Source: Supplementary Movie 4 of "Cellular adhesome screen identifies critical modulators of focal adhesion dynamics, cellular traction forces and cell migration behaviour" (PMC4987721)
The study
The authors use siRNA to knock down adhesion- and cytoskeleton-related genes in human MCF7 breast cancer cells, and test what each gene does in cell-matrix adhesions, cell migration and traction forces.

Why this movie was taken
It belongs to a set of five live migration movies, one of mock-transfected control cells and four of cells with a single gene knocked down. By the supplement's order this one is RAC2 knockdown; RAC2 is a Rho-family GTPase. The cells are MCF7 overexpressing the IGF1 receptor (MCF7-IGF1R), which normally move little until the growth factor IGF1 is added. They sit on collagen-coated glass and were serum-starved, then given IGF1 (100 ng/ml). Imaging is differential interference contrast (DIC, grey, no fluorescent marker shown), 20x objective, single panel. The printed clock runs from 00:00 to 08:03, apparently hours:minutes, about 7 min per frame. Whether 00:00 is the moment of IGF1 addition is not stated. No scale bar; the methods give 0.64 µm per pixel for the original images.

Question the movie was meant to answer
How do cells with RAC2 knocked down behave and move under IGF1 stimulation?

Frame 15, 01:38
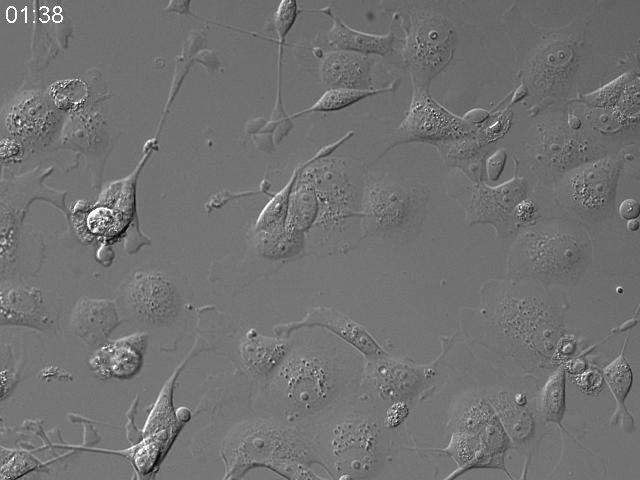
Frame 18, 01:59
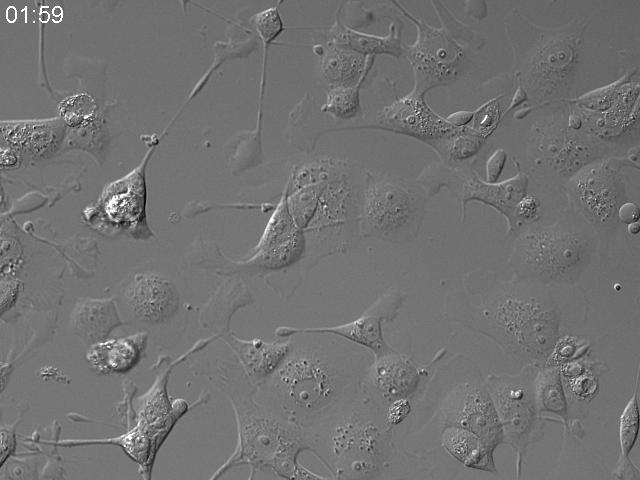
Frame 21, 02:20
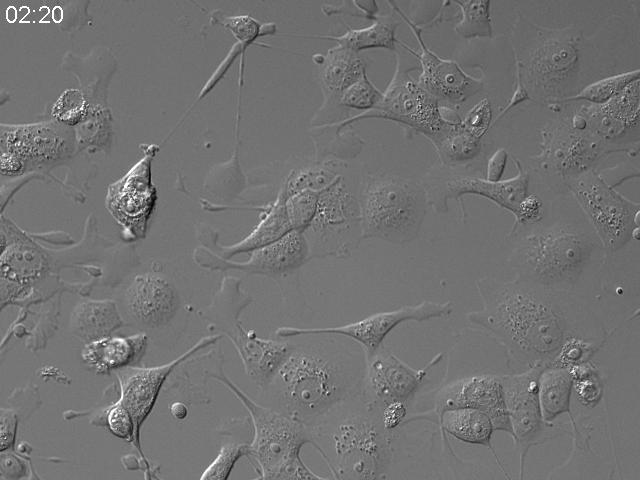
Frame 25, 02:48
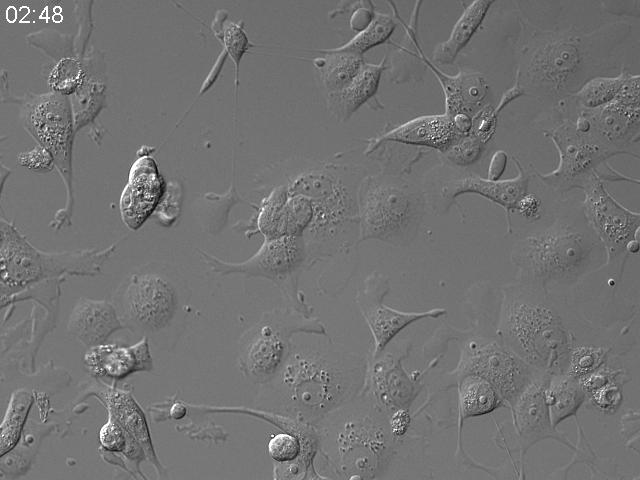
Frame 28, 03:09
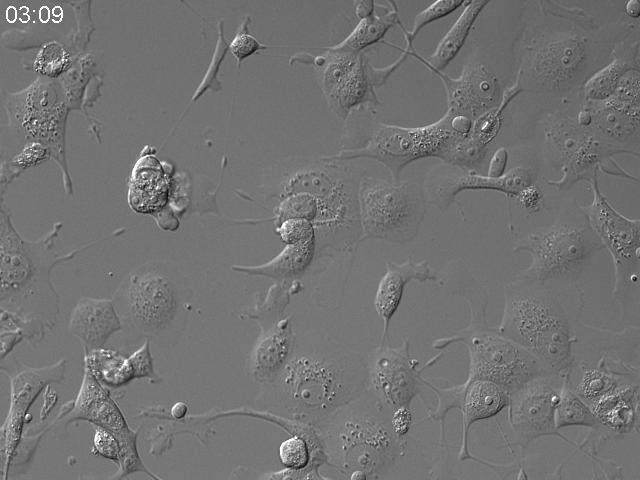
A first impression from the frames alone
A nucleus-free-looking fragment may crawl to another cluster, dock and persist for hours. The notes follow this piece only to 03:37, when it opens a fan and crawls away from the top-edge cell. At 03:51 a small body with fine processes sits at the left tip of the top cluster, close to where the fragment was at 03:37. A small, later rounder body remains there through most of the later frames to 08:03. If it is the same object, a torn-off front crossed open collagen, attached to another cell group and survived over four hours. Cytoplasts are known to crawl without a nucleus. Docking could transfer membrane, integrins or cytoplasm to unrelated cells, but that is speculation. The handover at 03:37-03:51 is the weak link, because the body could instead belong to the top cluster.

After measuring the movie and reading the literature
A torn-off cell front crawls to other cells
In one event, the front of a migrating breast cancer cell thinned to a thread, moved with no visible nucleus to a different group of cells, stopped there and apparently stayed for four hours; similar pieces formed in control cells, but the others followed did not settle on new cells.

Three tests this claim needs could not be run: a nuclear stain, a test of whether the thread conducts, and a membrane marker for fusion. What follows is shape and movement in DIC, for one full event.

The question was whether the crawling piece seen to 03:37 is the body at the top cluster's tip from 03:51. It is. Every frame from 29 to 36 shows one object. It opens a fan, moves 15-21 pixels per frame, and stops within two frames of touching the cluster. A round bead at that tip was there earlier and remains distinct.

The piece began as the leading lamella of a cell in the left clump. As the clump contracted, the neck drew into a thread and the front was left with no visible nucleus. After docking, a tailed, rounded body stays to the last frame, about 4 h 12 min. One measurement weakens this: area halves between frames 44 and 46, when neighbouring lamellae overlap it, so continuity there rests on the eye.

The piece was not cut free when it travelled. A thread joins its tail to the parent through the journey and about nine frames after docking, then fades into noise at frames 43-45. A thread is seen again at frames 66-70 and may be new contact or the old link. Whether it is a tube or an empty fibre is unknown.

Pieces without any visible thread do occur: a second one in this movie moves about 79 pixels in six frames and passes the cluster, and one in the mock control is alone at frames 62-68. TPM1 and PPP1R12B pieces return to their parents; HIPK3 shows only a small, uncertain one. So pinching off is seen in mock and at least three knockdowns, and does not need RAC2 loss, but docking and residence occurred in 1 of 5 clear pieces. Rates were not compared.

Text, Methods, Fig. 4 and supplement legends do not mention such pieces; images of Figs S3-S4 were not opened. The authors tracked nuclei.

The birth mechanism is already described for blebbisomes: one retraction, a nanotube, then severing, giving large motile bodies without a nucleus. What is left as new is a front, rather than a part left behind, that moves by a lamella and settles on other cells, once. I rate it a new case of a known kind. The unseen Hoechst channel would settle the nucleus; a membrane dye with photobleaching would settle the thread.

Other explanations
(1) Body made by the top cluster: against, followed in every frame to its position, and only the bead belongs to the cluster; about 4% for the arrival, about 10% that part of the late body (after f46) is cluster material, since area halves amid overlap. (2) Still-connected long protrusion, thread being a membrane tube: for, thread to f43 and again at f66-70; against, unresolved f45-60, but the detector is at noise there so this is weak. About 45-50% for some connection lasting to the end; the thread itself is certain in the journey, its nature (hollow tube or empty retraction fibre) unknown. (3) Passive pull along a thread, as a small bead appears to slide at f29-37: against, broad ruffling fan leads and it moves away from its own anchor; an unseen thread ahead is not excluded. About 8%. (4) Small nucleated cell: against, born as a lamella seen from f2 and flat without nucleus; about 5%. (5) RAC2-specific: against, also in mock, PPP1R12B and TPM1; a change in rate was not tested.

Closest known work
Nearest, opened by keyword passages: PMC11906356 (blebbisomes). Same: up to 20 um, no definable nucleus, independently motile, formed by one retraction with a nanotube to the body until severed, seen in DIC, human cancers including breast. Differs: defined by long-lived blebbing and being left behind as the cell moves; here a leading lamella moves by a fan and stops on another cell group. Left as new: only this one docking-and-residence event. Also opened by keyword: PMC10723291 (C. elegans Rac preprint): Rac-pathway loss makes a leader cell shed an enucleate patch that stays functional for a time; related gene family, but in vivo and non-protrusive, and our pieces also form in mock. Abstract only: PMC5206284 (model of lamellipodial fragment motility); PMC12376581 and preprint PMC11042361 (tumour cells shed nucleus-free fragments at capillary bifurcations; preprint reports uptake by endothelial and immune cells); PMC13419584 (motile neutrophil cytoplasts). Classic microplast and keratocyte-fragment work is recalled, not tested.

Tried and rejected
That the round bead is the fragment: rejected, it is on the cluster before arrival and stays separate. That RAC2 loss is required: rejected, mock shows a free piece; rate not tested. Thread loss after f45 as proof of severing: rejected, signal at noise and cells in the sampling zone. Constant area as support for identity: withdrawn, it halves at f44-46. Segmented area before f29: not used, thin lamella missed and neighbour included.

